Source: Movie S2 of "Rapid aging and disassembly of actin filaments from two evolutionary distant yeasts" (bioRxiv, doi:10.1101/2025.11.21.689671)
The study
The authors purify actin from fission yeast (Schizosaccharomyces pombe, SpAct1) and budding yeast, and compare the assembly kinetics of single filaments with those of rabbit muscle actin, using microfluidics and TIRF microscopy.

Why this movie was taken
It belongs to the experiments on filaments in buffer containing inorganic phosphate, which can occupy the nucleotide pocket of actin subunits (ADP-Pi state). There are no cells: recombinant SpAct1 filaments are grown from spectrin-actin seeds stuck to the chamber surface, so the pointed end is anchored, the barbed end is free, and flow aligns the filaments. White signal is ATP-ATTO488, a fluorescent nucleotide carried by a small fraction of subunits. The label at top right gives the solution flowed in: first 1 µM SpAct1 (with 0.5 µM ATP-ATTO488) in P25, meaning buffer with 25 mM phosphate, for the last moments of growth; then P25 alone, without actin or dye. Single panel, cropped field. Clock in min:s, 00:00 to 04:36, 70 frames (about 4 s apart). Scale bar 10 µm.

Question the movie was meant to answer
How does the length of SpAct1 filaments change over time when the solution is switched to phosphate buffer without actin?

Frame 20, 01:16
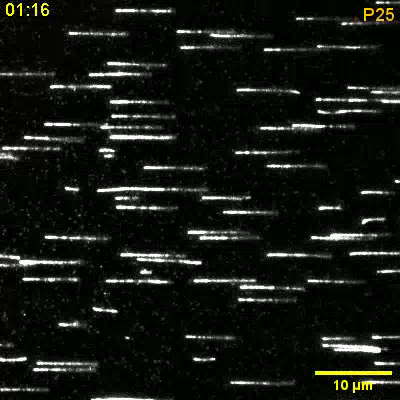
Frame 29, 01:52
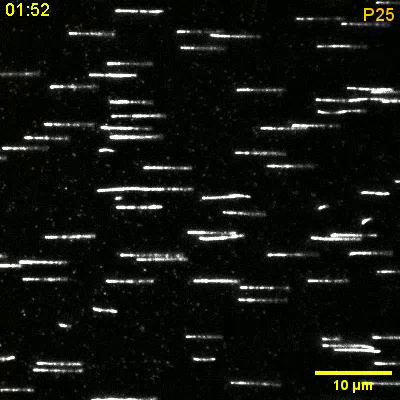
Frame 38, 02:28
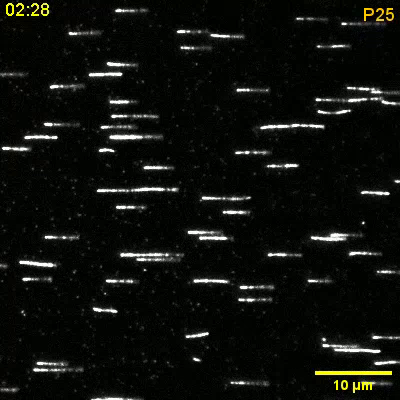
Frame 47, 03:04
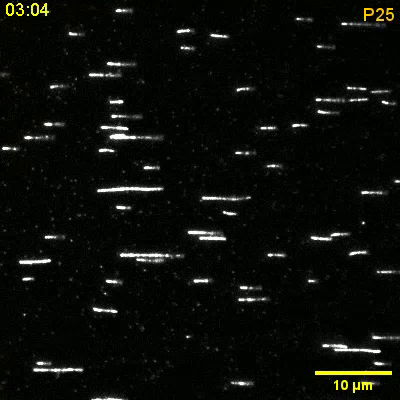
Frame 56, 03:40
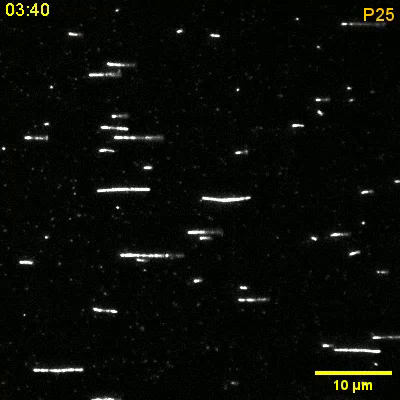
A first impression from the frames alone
SpAct1 barbed ends shrink fast at once in 25 mM phosphate, with no slow start and no later slowing. Frames: after the label changes to P25, downstream tips retreat within about 4-8 s and keep about 0.05 µm/s (about 20 subunits/s at 2.7 nm each) until most filaments are specks near 03:40. Established: muscle ADP-Pi actin leaves the barbed end slowly, and added phosphate slows muscle ADP filaments. Inference: full speed within 8 s leaves room for at most roughly 160 slowly dissociating terminal subunits. Either a long-lived protective ADP-Pi state is missing from SpAct1 ends, or ADP-Pi SpAct1 itself leaves fast. The loss of new and old segments at one rate argues against gradual phosphate release setting the pace.

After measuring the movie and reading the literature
Fission yeast actin shrinks fast despite phosphate
In one movie, all 16 fission yeast actin filaments chosen for tracking lost about 20 subunits per second from their free ends in phosphate, which nearly stops muscle actin; the source paper already reports and plots this.

When actin is washed away, a filament loses subunits from its barbed end at a pace set by the nucleotide there. Phosphate in the pocket slows this strongly in muscle actin. The first reader saw fission yeast filaments shrink quickly, at once and steadily in 25 mM phosphate.

'At once' is not secure. Frames are 4 s apart and contrast changes at the switch. In the first 16 s, 12 to 14 of 16 filaments, depending on threshold, were slower than later, 4 by more than half; the difference is significant at two of three thresholds. Solution exchange or a brief protected end could both do this, and the authors discard first frames for the second reason.

Fast and nearly steady shrinkage is real. All 16 selected filaments lost 17.6 to 24.2 subunits per second, mean 21.0, then 19.3 later; slight slowing is not excluded. Of 13 tracks left out, 12 also exceed 10.7, though one of these is a tracking jump and another track does not move. Not every filament disappears: 15 of 49 keep a quarter of their bright length, probably stuck to the surface, which I did not test. Similar tracking of Movie S1 recovers the paper's growth rate. Bleaching and drift are too small to matter.

The paper already reports this. Figure 2B shows the condition at 16.5 subunits per second, and Figure 2C gives about 19, falling to 6.4 at 200 mM; muscle falls from 6.5 to 0.10. Salt controls change little. The mechanism therefore rests on the paper's titrations, not on this movie: ADP-Pi yeast actin leaves faster, binds phosphate more weakly at the end, and at 25 mM much is lost as ADP. An ADP-Pi state is not missing, since filaments moved to phosphate-free buffer start slowly and accelerate. Muscle actin in 25 mM phosphate loses 0.64 by the same method.

A mismatch remains. In the authors' two-route scheme, a filament full of phosphate should not exceed 10.7 (highest replicate about 12.7); 16 of 16 filaments here do. With published constants, interior occupancy would be 0.08 to 0.57 without rebinding and at most 0.29 with modest rebinding. But some combinations fit no occupancy at all, so the constants or scheme may be at fault, and the authors' comparison of 50 and 200 mM argues for a saturated interior. I give a mostly ADP interior 0.3. It needs graded-phosphate growth and sub-second imaging, neither of which was available.

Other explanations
1. ADP-Pi SpAct1 alone leaves at about 20 sub/s. Against: 6.4±0.9 at 200 mM. 0.03.
2. Phosphate has no effect. Against: Fig 2C falls about 30% at 25 mM; S4 salts do not reproduce this. 0.02.
3. Bleaching, drift or contrast. Against: fixed-threshold tips, bright arrested filaments, at most 1.2 px shift, S1 scale check. 0.02.
4. Severing or detachment. Against for tracked filaments: continuous retreat, fixed upstream end. Not excluded in crowded objects. 0.03.
5. A brief protected end at the switch (affects the start only). For: 12-14 of 16 start slower; Methods drop first frames 'to bypass the intermediary ADP·Pi state'. Against: threshold dependence; seconds of solution exchange would look the same. 0.3.
6. Surface sticking explains the 15 of 49 survivors. For: the paper excludes stuck filaments. Not tested individually. 0.85.

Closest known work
Nearest, and the same result: the source preprint (opened). Nothing in the main observation is left as new.
PMC3181223 (opened, passages; Jégou 2011): muscle actin, same method; ADP filaments in 25 mM phosphate lose about 0.64 sub/s, slowing instantly on exposure; ADP-Pi 0.16, ADP 5.8, end phosphate release 1.8/s. Same: constant rate in phosphate. Differs: about 30-fold slower.
PMC10643162 (opened, passages; Oosterheert 2023): β-actin N111S releases phosphate at 0.1/s or faster, with shortened ADP-Pi caps tested by flow-out; wild-type speeds up over minutes. Differs: mutant mammalian actin, no added phosphate in passages read.
Ti & Pollard 2011 (S. pombe bulk phosphate release): not opened, known only through the preprint; searches 18, 29, 31 did not return it.
What may be new is only the mismatch in novel_case; one search for core phosphate affinity gave no match, which is weak evidence.

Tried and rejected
First tracker with different thresholds before and after the label change: onset unreliable, replaced by fixed threshold.
First bleaching control hit background through wrong coordinates; redone. One control filament lost about 30% of brightness.
Selection by eye: checked by running the 13 excluded tracks too.
Growth before the switch: median 2.4 sub/s, below about 10 predicted for 1 µM from Fig 1E constants. Unexplained; high background and threshold may hide dim tips.
Reader's '160 protected subunits' bound: rejected, the onset is uncertain.
Claim that ADP interior follows necessarily: narrowed after the sensitivity run.

